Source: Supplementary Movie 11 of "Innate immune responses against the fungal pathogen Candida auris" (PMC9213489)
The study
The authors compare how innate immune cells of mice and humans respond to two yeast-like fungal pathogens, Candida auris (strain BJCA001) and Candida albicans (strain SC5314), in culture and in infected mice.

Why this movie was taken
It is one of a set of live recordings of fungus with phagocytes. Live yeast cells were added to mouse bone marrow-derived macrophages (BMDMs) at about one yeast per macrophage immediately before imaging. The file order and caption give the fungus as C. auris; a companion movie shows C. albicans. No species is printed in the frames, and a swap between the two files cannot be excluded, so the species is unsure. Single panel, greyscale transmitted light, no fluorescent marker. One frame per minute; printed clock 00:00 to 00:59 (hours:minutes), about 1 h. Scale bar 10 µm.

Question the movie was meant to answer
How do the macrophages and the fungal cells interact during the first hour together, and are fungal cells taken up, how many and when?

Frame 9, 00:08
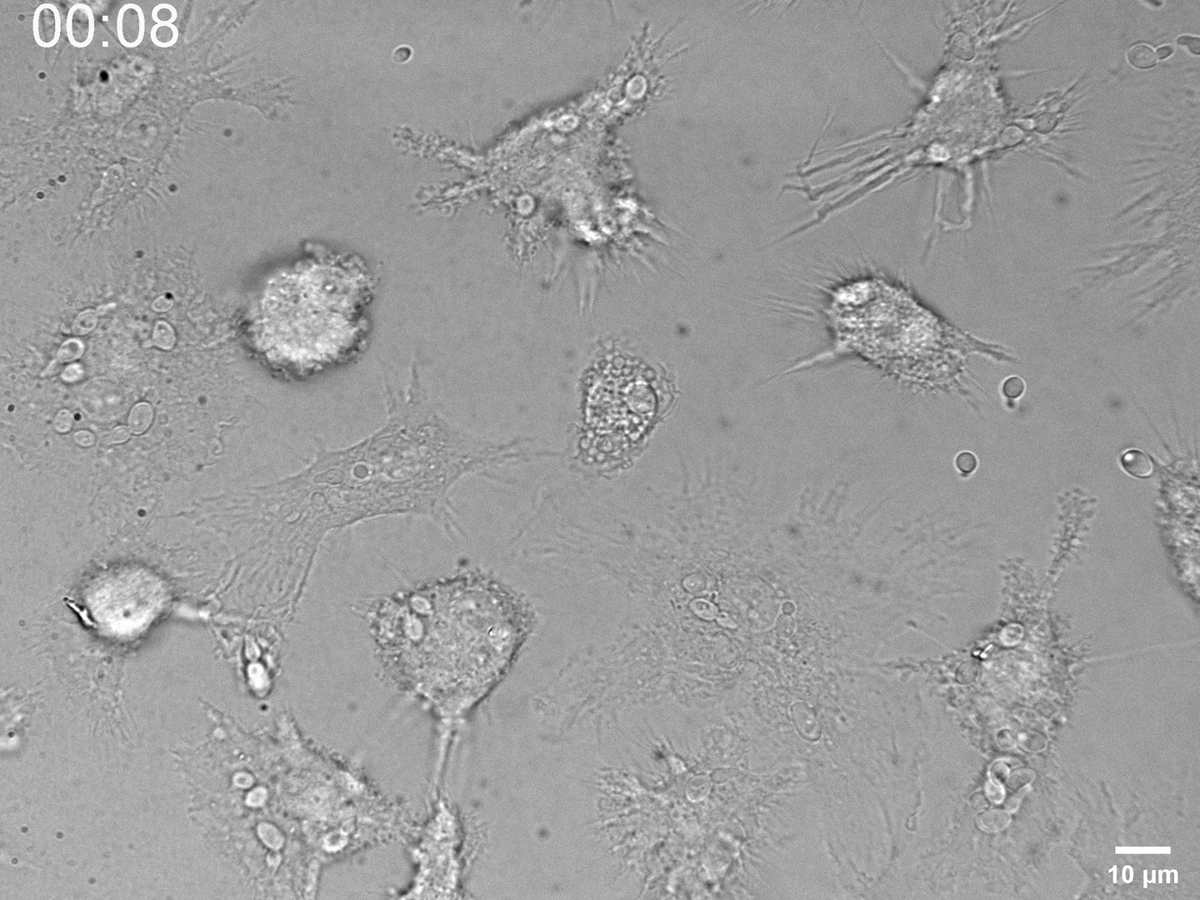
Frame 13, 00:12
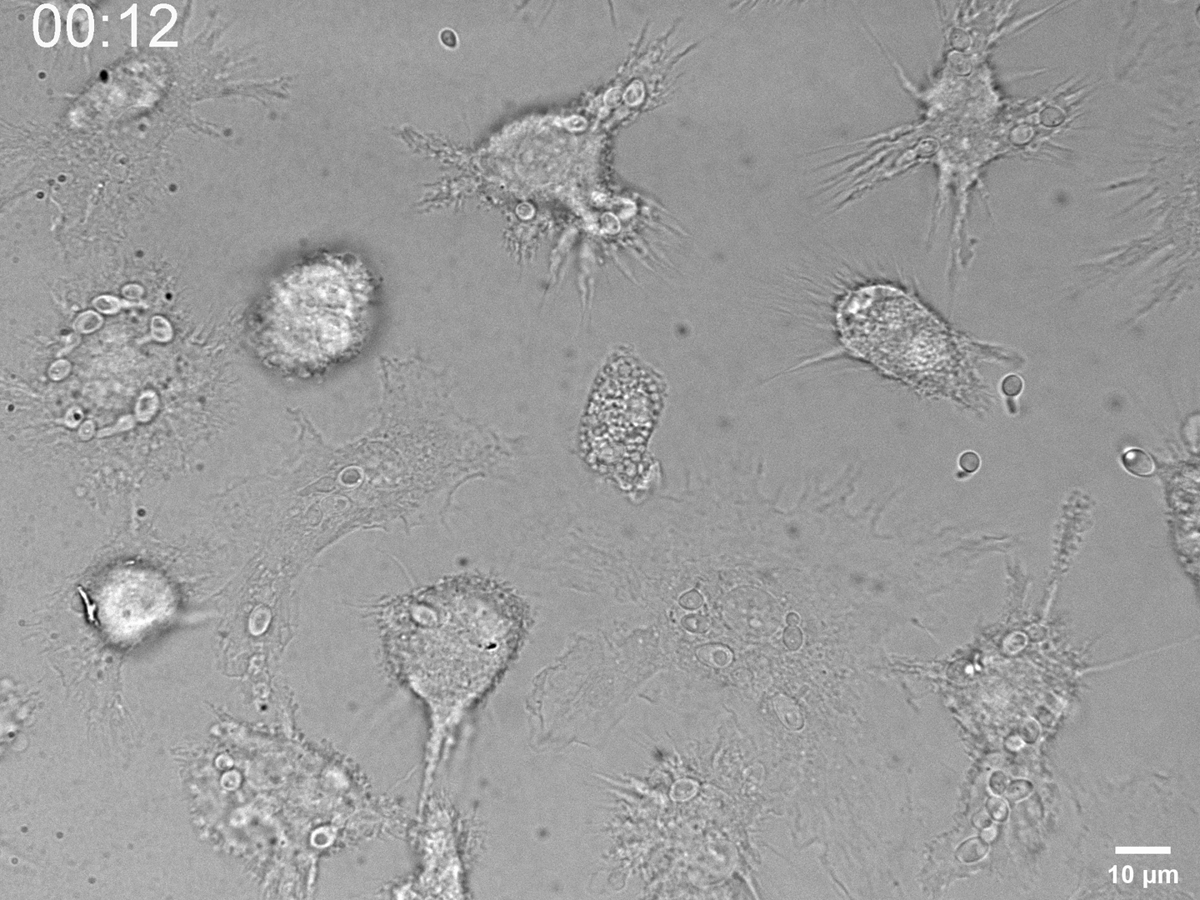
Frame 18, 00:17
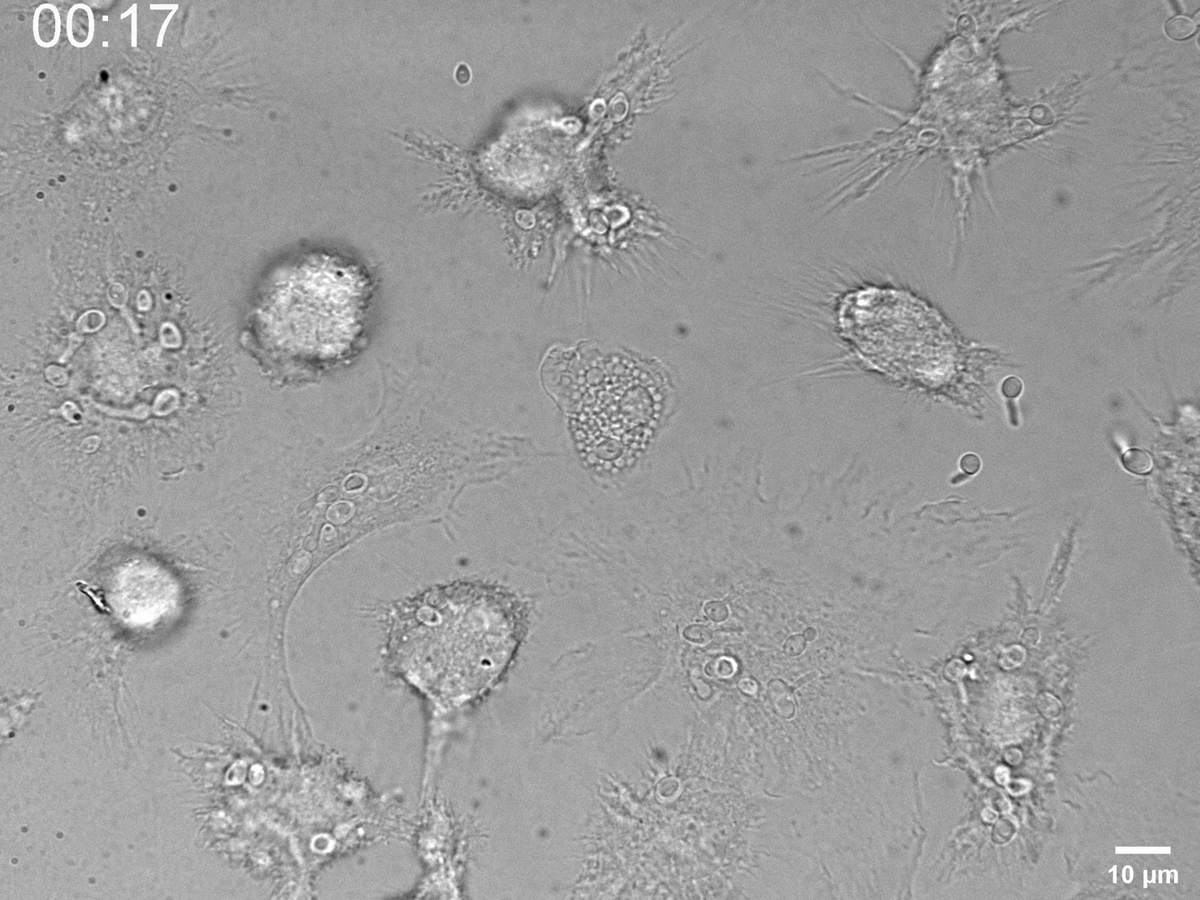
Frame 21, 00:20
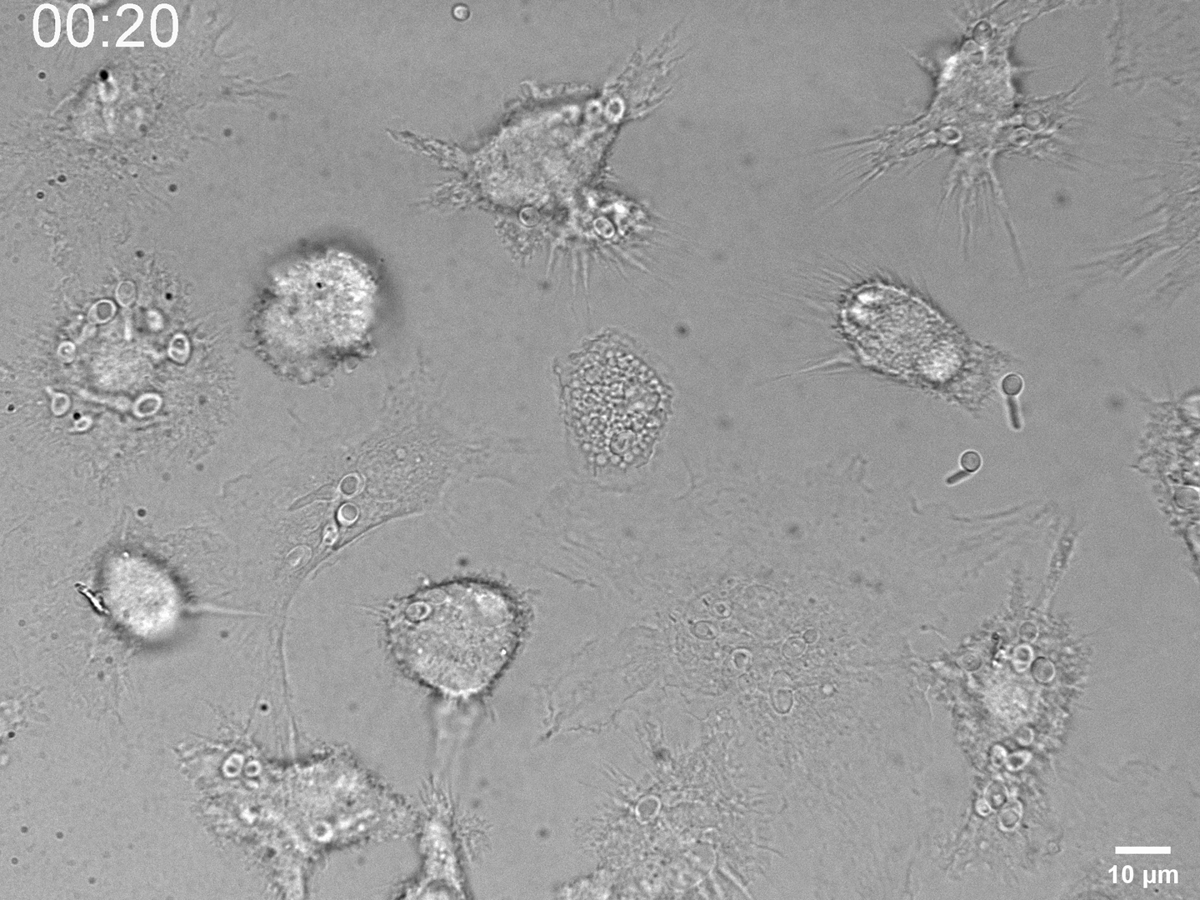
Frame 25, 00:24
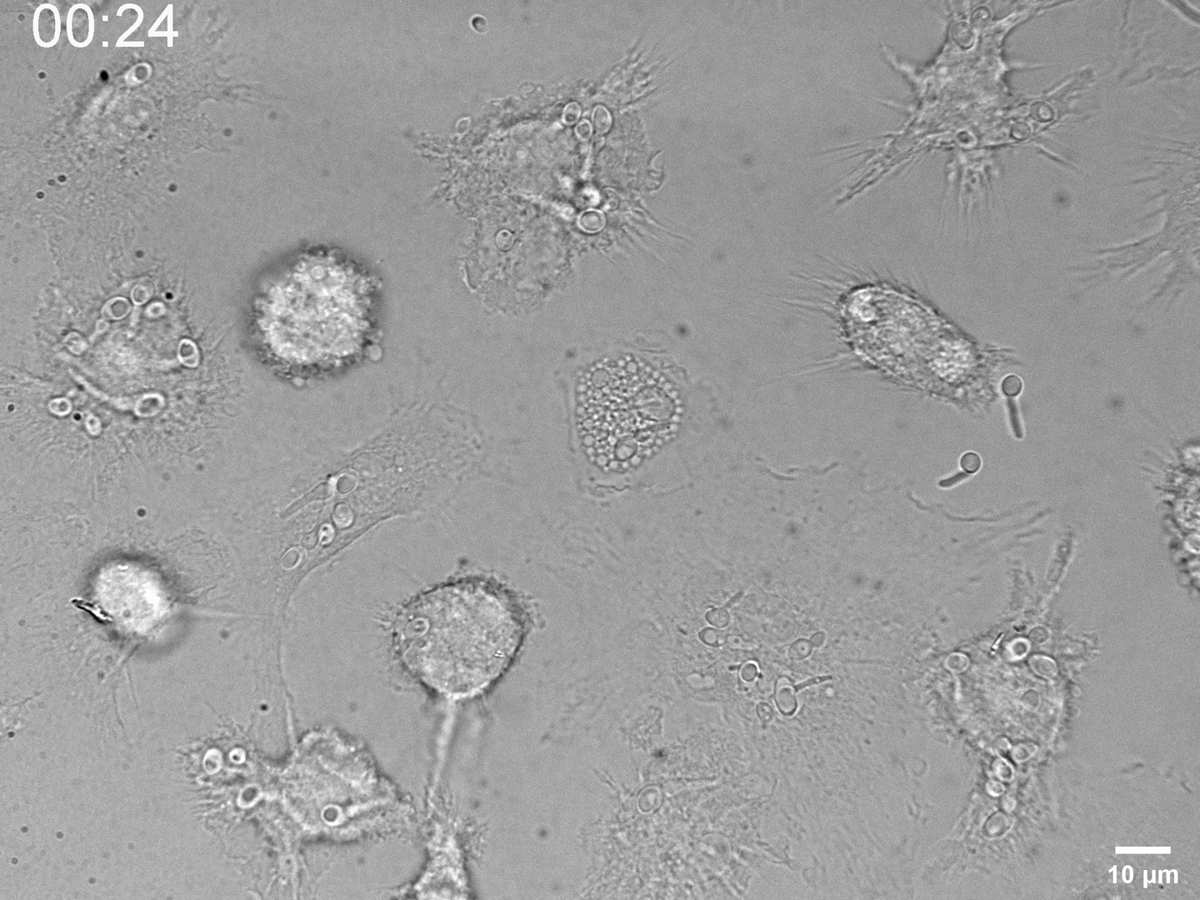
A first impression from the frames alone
Captured germ tube elongates about as fast as free ones. Frames: the captured bud plus its projection lengthens from about 5 µm (00:08) to 16 µm (00:29) and about 18 µm (00:44). The two free tubes grow at a similar 0.25-0.35 µm per minute. Inference: during this hour the macrophage does not visibly slow tip growth, so either the phagosome is not yet restrictive or it is not sealed. The smaller gain after 00:29 (about 2 µm in 15 min) could be late slowing, which the notes do not stress, or overlap and tilt hiding the tip.

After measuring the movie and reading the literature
Swallowed yeast thread not visibly slowed at first
One yeast thread in an immune cell's grip lengthened at first no more slowly than two free threads nearby, as an earlier study of the same fungus in macrophage cell lines had already measured.

The tests that would settle this, inside/outside staining, a phagosome marker and 3D tip tracing, are not available, and no free tube can be measured after frame 40. What can be asked is whether a captured tube visibly lengthens more slowly than free ones early on. It does not, in 1 of 1 captured tube against 2 free tubes.

A budding pair is wrapped at clock 00:02 and then moves with the contents of the spread cell. The bud continues as a tube. From the mother-bud neck it measures 6.7 µm at frame 9, 14-15 µm at frames 25-29 and about 20 µm at frame 45. Its slope is 0.46 µm/min over frames 9-31 and 0.34 over frames 9-46. The two free yeasts extend at 0.37 and 0.31 µm/min over the early period. With 1.3 µm scatter from curling and tilt, this excludes strong early slowing but does not prove equality.

Measurements against a wider claim are as follows. The same tube shows 0.14 µm/min over frames 21-35, while its tip is hooked, and again over frames 45-58. A second tube in that cell grows fast until frame 46, then 0.15±0.15. A third, in another macrophage, shows 0.10±0.10 from frame 40. Most yeasts in the right-hand macrophage show no long tube in focus. Late slowing is therefore possible; tilt and overlap are equally open.

Supplementary Movie 13 gives one repeat on one tube: 0.31 µm/min while free, 0.45 (0.31-0.59) for eight minutes during and after engulfment, then lost.

The species follows from a visual match: the source figure shows this field labelled C. albicans SC5314, and the companion movie shows budding chains like the C. auris panel. The figure calls frame 14 '30min', so absolute rates could be about half; the comparison is unaffected.

The interpretation is partly supported. Whether the compartment is sealed, acidic or even internal is unseen, and the reader's two options are not exhaustive, since hyphae grow inside acidic phagosomes. Bain et al. (2014) made this comparison over 80 minutes with 15-20 hyphae per condition: equal growth inside and outside in two macrophage lines, some impairment in elicited primary macrophages. A later paper describes normal early growth, then tip arrest. The source paper's Fig. 2 and the passages read report no tube growth; Supplementary Fig. 6, for the Movie 13 experiment, was not opened. The early observation is real and already known.

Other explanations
1) Capture slows growth later in the hour (35%; compatible with the early result). For: late A 0.14, C 0.15±0.15, T 0.10±0.10 µm/min. Against: no late free control, tilt, overlap, few points. 2) Tube outside or only partly wrapped (15%). For: transmitted light only, no impermeant dye. Against: wrapping at f3 and re-orientation with cell contents. Not excluded. 3) Modest early slowing hidden by noise or by the included bud (15%). For: residual SD 1.3 µm; bud enlargement could inflate the slope. Against: early slope is above both free slopes. 4) Capture speeds growth (5%). For: 0.46 against 0.31-0.37. Against: noise; f9-46 slope is 0.34. 5) Overlap lengthens A artificially (10%). For: other tubes meet its tip at f31-39 and cross its base after f47. Against: isolated continuous ridge at f15-28 and f45-46. 6) Clock error, affecting absolute rates only: Fig. 2f '30min' shows frame 14 and '60min' resembles about f22-31, so rates could be about half.

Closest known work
Nearest: PMC4324242 (Bain 2014, passages opened): extension of extracellular versus phagocytosed C. albicans over 80 min in live movies, 15-20 hyphae per condition; 'CAI4 hyphae grew as efficiently inside the phagosome as extracellularly' in RAW264.7 and J774.1, impaired to some extent in thioglycolate-elicited macrophages. Same comparison and timescale; differs in macrophage (BMDM) and strain (SC5314). Left as new: only those two details, on one early tube, which is not enough to claim a new case. PMC6134096 (Westman 2018, opened): hyphae extend inside acidic phagosomes; its Fig. S2E compares lengths inside and outside at 3 h (figure not viewed). PMC11482207 (passages opened): normal early internal growth, later many tips stop and swell; fits possible late slowing. PMC3305454 (passages opened): engulfment speed versus hyphal length; no captured/free growth comparison in the passages. PMC10581180 (listed only, not opened): hyphal folding.

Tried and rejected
Automatic segmentation of free yeasts merged them with macrophage edges and failed; replaced by endpoint tracing. Tube T at f30 was rejected as a start because its trace followed a different structure (21 then 13 µm). Following the upper free tube after its engulfment at about f36 failed because it vanished in the macrophage, so the cleanest within-tube test in this movie is missing. Following the Movie 13 tube after f44 failed. Suppression of captured yeasts in Movie 13 was not tested because out-of-plane tubes cannot be excluded. The C. auris reading of this movie was rejected from Fig. 2f.

